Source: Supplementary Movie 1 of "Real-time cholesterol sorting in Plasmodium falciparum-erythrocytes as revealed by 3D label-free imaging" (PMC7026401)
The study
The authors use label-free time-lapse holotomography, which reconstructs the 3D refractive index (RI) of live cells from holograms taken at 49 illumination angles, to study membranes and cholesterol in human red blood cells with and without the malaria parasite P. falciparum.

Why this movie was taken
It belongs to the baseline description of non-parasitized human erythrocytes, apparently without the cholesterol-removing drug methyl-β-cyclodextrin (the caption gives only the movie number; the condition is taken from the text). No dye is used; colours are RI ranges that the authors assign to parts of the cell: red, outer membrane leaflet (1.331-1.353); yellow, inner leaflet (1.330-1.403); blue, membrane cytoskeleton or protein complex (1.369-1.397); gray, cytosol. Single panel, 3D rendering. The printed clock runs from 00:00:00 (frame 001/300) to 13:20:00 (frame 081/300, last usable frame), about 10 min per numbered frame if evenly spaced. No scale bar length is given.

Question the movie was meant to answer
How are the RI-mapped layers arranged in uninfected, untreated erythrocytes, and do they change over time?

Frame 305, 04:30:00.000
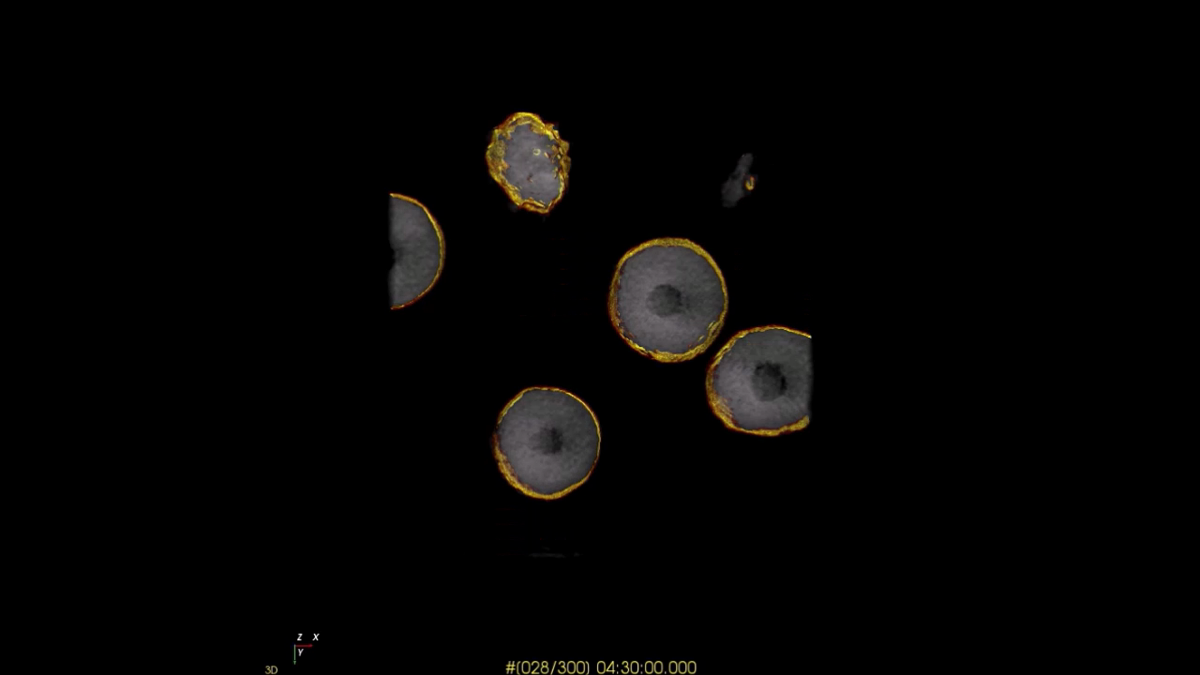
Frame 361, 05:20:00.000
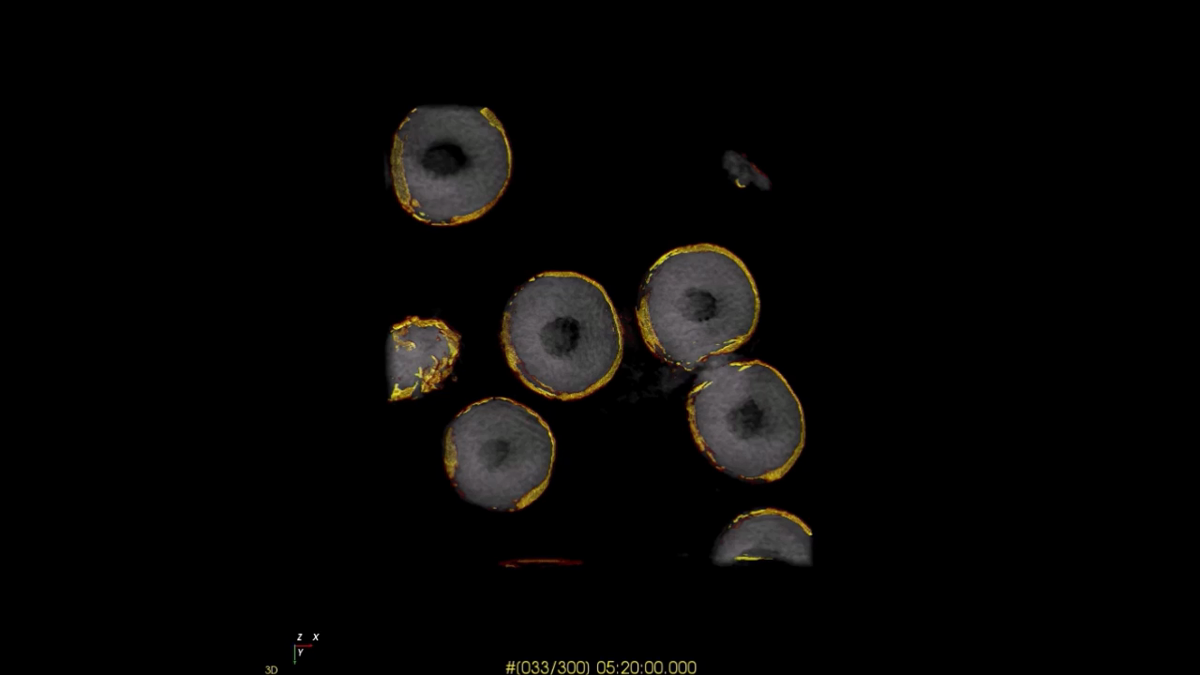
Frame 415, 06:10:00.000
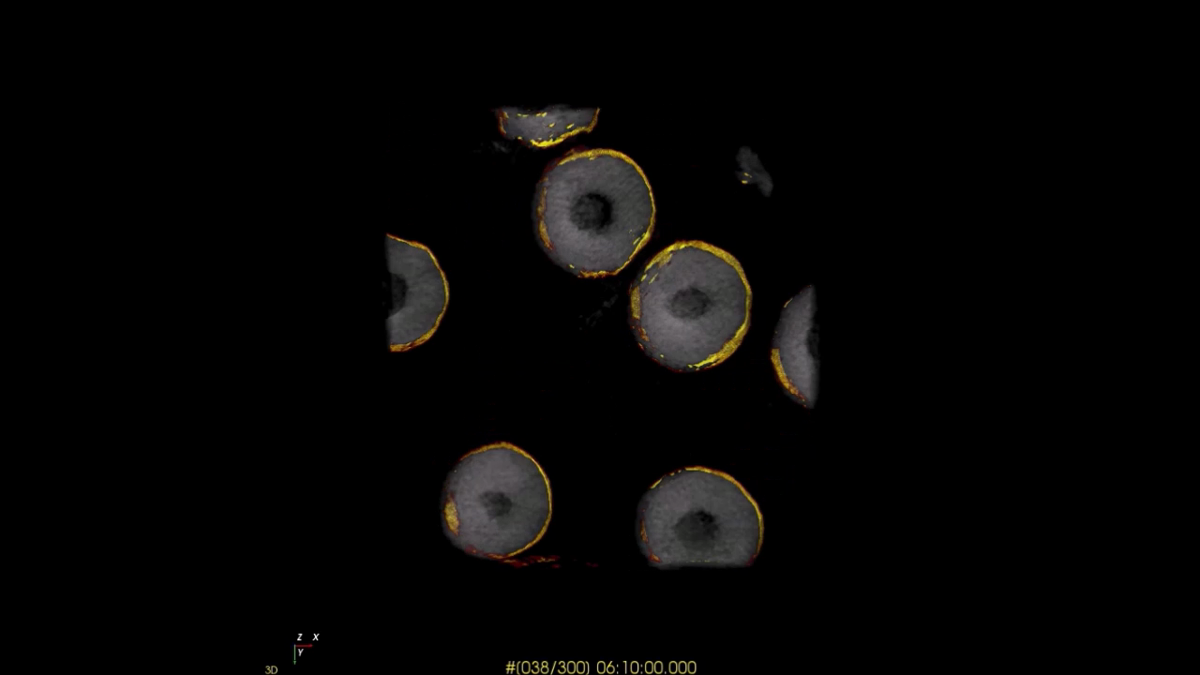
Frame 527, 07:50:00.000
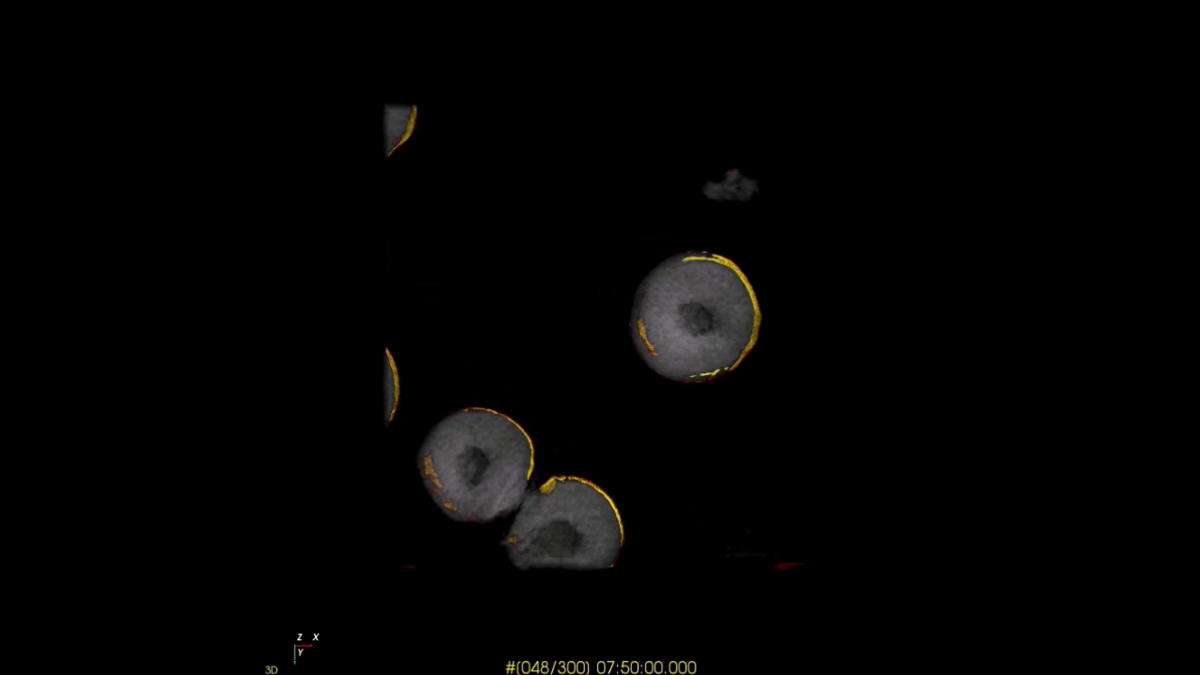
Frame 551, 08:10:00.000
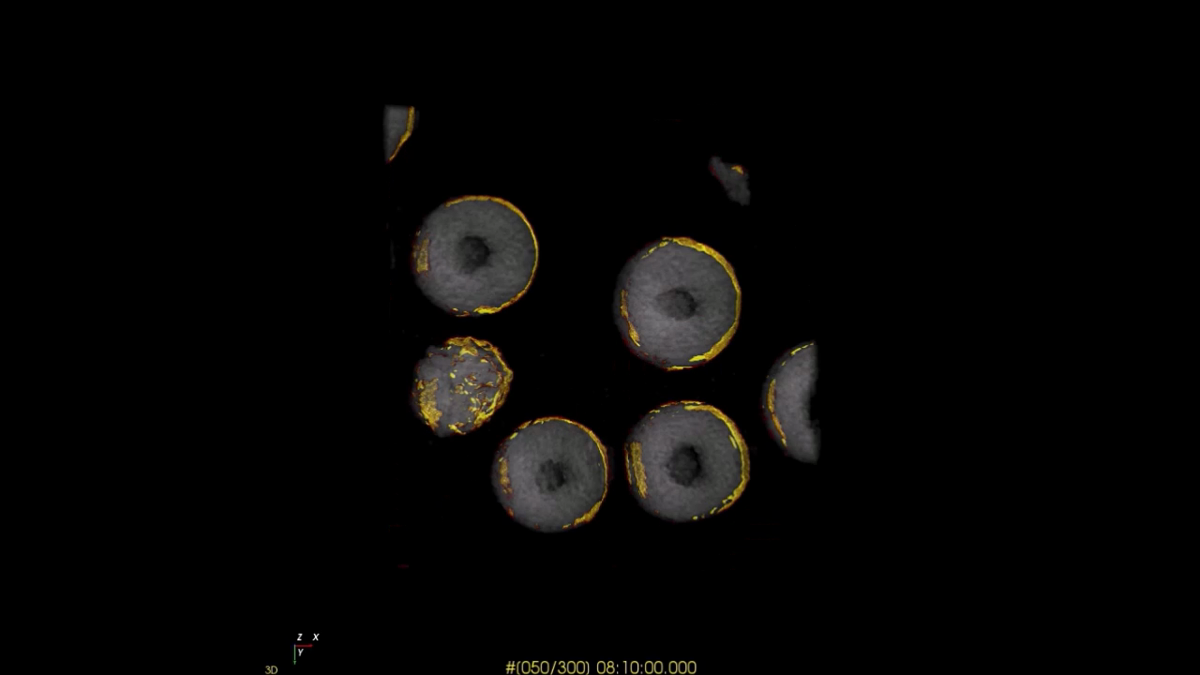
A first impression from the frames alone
Mapped layer order partly inverts: cytosol-range signal comes to lie outside the inner-leaflet-range patch. Seen: early on, inner-leaflet-range signal bounds the cell. From about 05:10 the signal on one side withdraws into a patch set inward from the edge, with haemoglobin-range signal outside it, and this arrangement persists to 13:20. Established: an inner leaflet cannot lie inside the cytosol it bounds, and bilayers are below optical resolution. Inference: the label tracks a smoothed RI gradient that softens with time, from changing medium RI, temperature, focus or calibration, rather than a leaflet. A drift like this in untreated cells could be mistaken for membrane loss in drug-treated samples, so it matters for the study's comparisons.

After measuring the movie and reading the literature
False-colour membrane layer drifts in untreated red cells
Over 13 hours in one movie, the colour assigned to the inner membrane of untreated red blood cells is lost on the same side of nearly every smooth cell measured and ends up inside a grey fringe, which looks more like slow one-sided image blurring than membrane moving inward, though this cause was not tested directly.

What could not be tested comes first: there are no raw refractive-index maps, beads or dye, so the cause below is inferred, and the pattern was not reproduced elsewhere. The one cell measured in Movie 3 kept its rim, and neither other movie shows the grey layer.

A red cell's inner leaflet must enclose its cytosol. In this movie of untreated erythrocytes, the yellow 'inner leaflet' starts as a rim and ends, on the left, as a patch inside grey 'cytosol'. The left inset exceeds 5 pixels in 0 of 32 views before 4.6 h in each resident; after 7.5 h it does so in 40 of 40 views of one and 28 of 42 of the other, 11 of whose remaining views have lost left yellow altogether. Among visitors it is seen in 13 of 15 non-repeated late views, and in 0 of 4 early ones. These are repeated views of few cells in one movie, and the second resident was already poor in left yellow in 11 of 32 early views.

One part of the description needs correcting. The yellow does not retreat. Its span hardly changes (116 to 119 and 107 to 106 pixels), while the grey disc grows past it (120 to 133 and 112 to 120), and the edge softens on that side alone.

The pattern looks optical. The residents lose the left rim at 6.1 and 6.0 h, and the surviving arc keeps one image direction wherever cells lie. In spiky cells colour shifts from left (16 of 16 early views) to right (6 of 6 views at 6 to 9 h). A debris flake, not an intact cell, also loses colour at similar grey area, though it rotates and shows no clear direction. The paper's Fig. 1F draws a render box in RI and RI gradient and its colour ranges overlap, so I infer that gradient helps set colour. A toy one-sided blur gives the same order of layers and a nearly fixed yellow span, and a uniform index shift does not; but it reaches only 7 of the 11 pixels, and stronger blur erases the yellow. This supports the first reader's softened-gradient idea and favours directional drift over medium index. Common tilt or real spreading may contribute.

The paper cites this movie as showing stability without MβCD; the yellow class is not stable after about 5 h. Broken or thickened yellow is also how Fig. 1K-L reads drug effects, so time and calibration need matching. Nothing here shows those panels are wrong. All five figures were opened and none plots the drift. Calibration and blurring effects are familiar in this technique, so I score this as an artefact.

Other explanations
(a) Real swelling or spreading as sole cause, 0.09. For: grey area +20%. Against: span constant, one fixed direction in separately moving cells. Contribution not excluded.
(b) Common tilt, lift or z drift of cells relative to the render plane, 0.10. For: fixed in the image. Against: should not by itself widen the disc. Not tested (no side views in the movie).
(c) Uniform medium RI or threshold change as sole cause, 0.05. For: haze between cells is often higher later. Against: should be symmetric; toy offset was.
(d) Real one-sided membrane loss or infolding, 0.02. Against: bilayers below resolution (established), common direction and timing, debris also changes. No dye, so not formally excluded.
(e) Contacts break rims locally (frames 331, 373) but isolated cells show the pattern: rejected as sole cause.

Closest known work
Nearest: PMC7526686 (passages opened), ODT of platelets: day-to-day calibration on buffer background could cause minor RI differences. Same concern; no within-movie drift, direction or layer order.
PMC13559529 (passages opened), ODT review: boundary artefacts, low-frequency blurring, gradient filtering against aberration-induced artefacts. General kind known; not this case.
PMC7026401 (opened): same movie, opposite statement (stable).
PMC10288613 (passages opened): red-cell holotomography; storage gives echinocytes. Not rim-layer drift.
PMC8889714 (passages opened): TomoStudio on P. knowlesi red cells; no leaflet colouring in passages seen.
PMC8865471 (searched): cites the source; no critique found.
PMC12622439 (abstract only): RI thresholding lacks biochemical specificity.
Left as new: only that this published 'stable' control shows a measurable one-sided drift of its colour classes.

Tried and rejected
Distance-transform tracking drifted between cells; replaced by watershed and shape filters. B lost for much of 4.9-6.2 h. Movie 3 automatic tracking lost the cell; replaced by seeded fits. Flake direction: inconclusive. Uniform RI offset: does not give the pattern. Spiky-cell test added: agrees, few cells. Visitor growth in area not testable, because visitors are different cells. Eight literature queries found no report of this drift; open PMC titles and abstracts only.

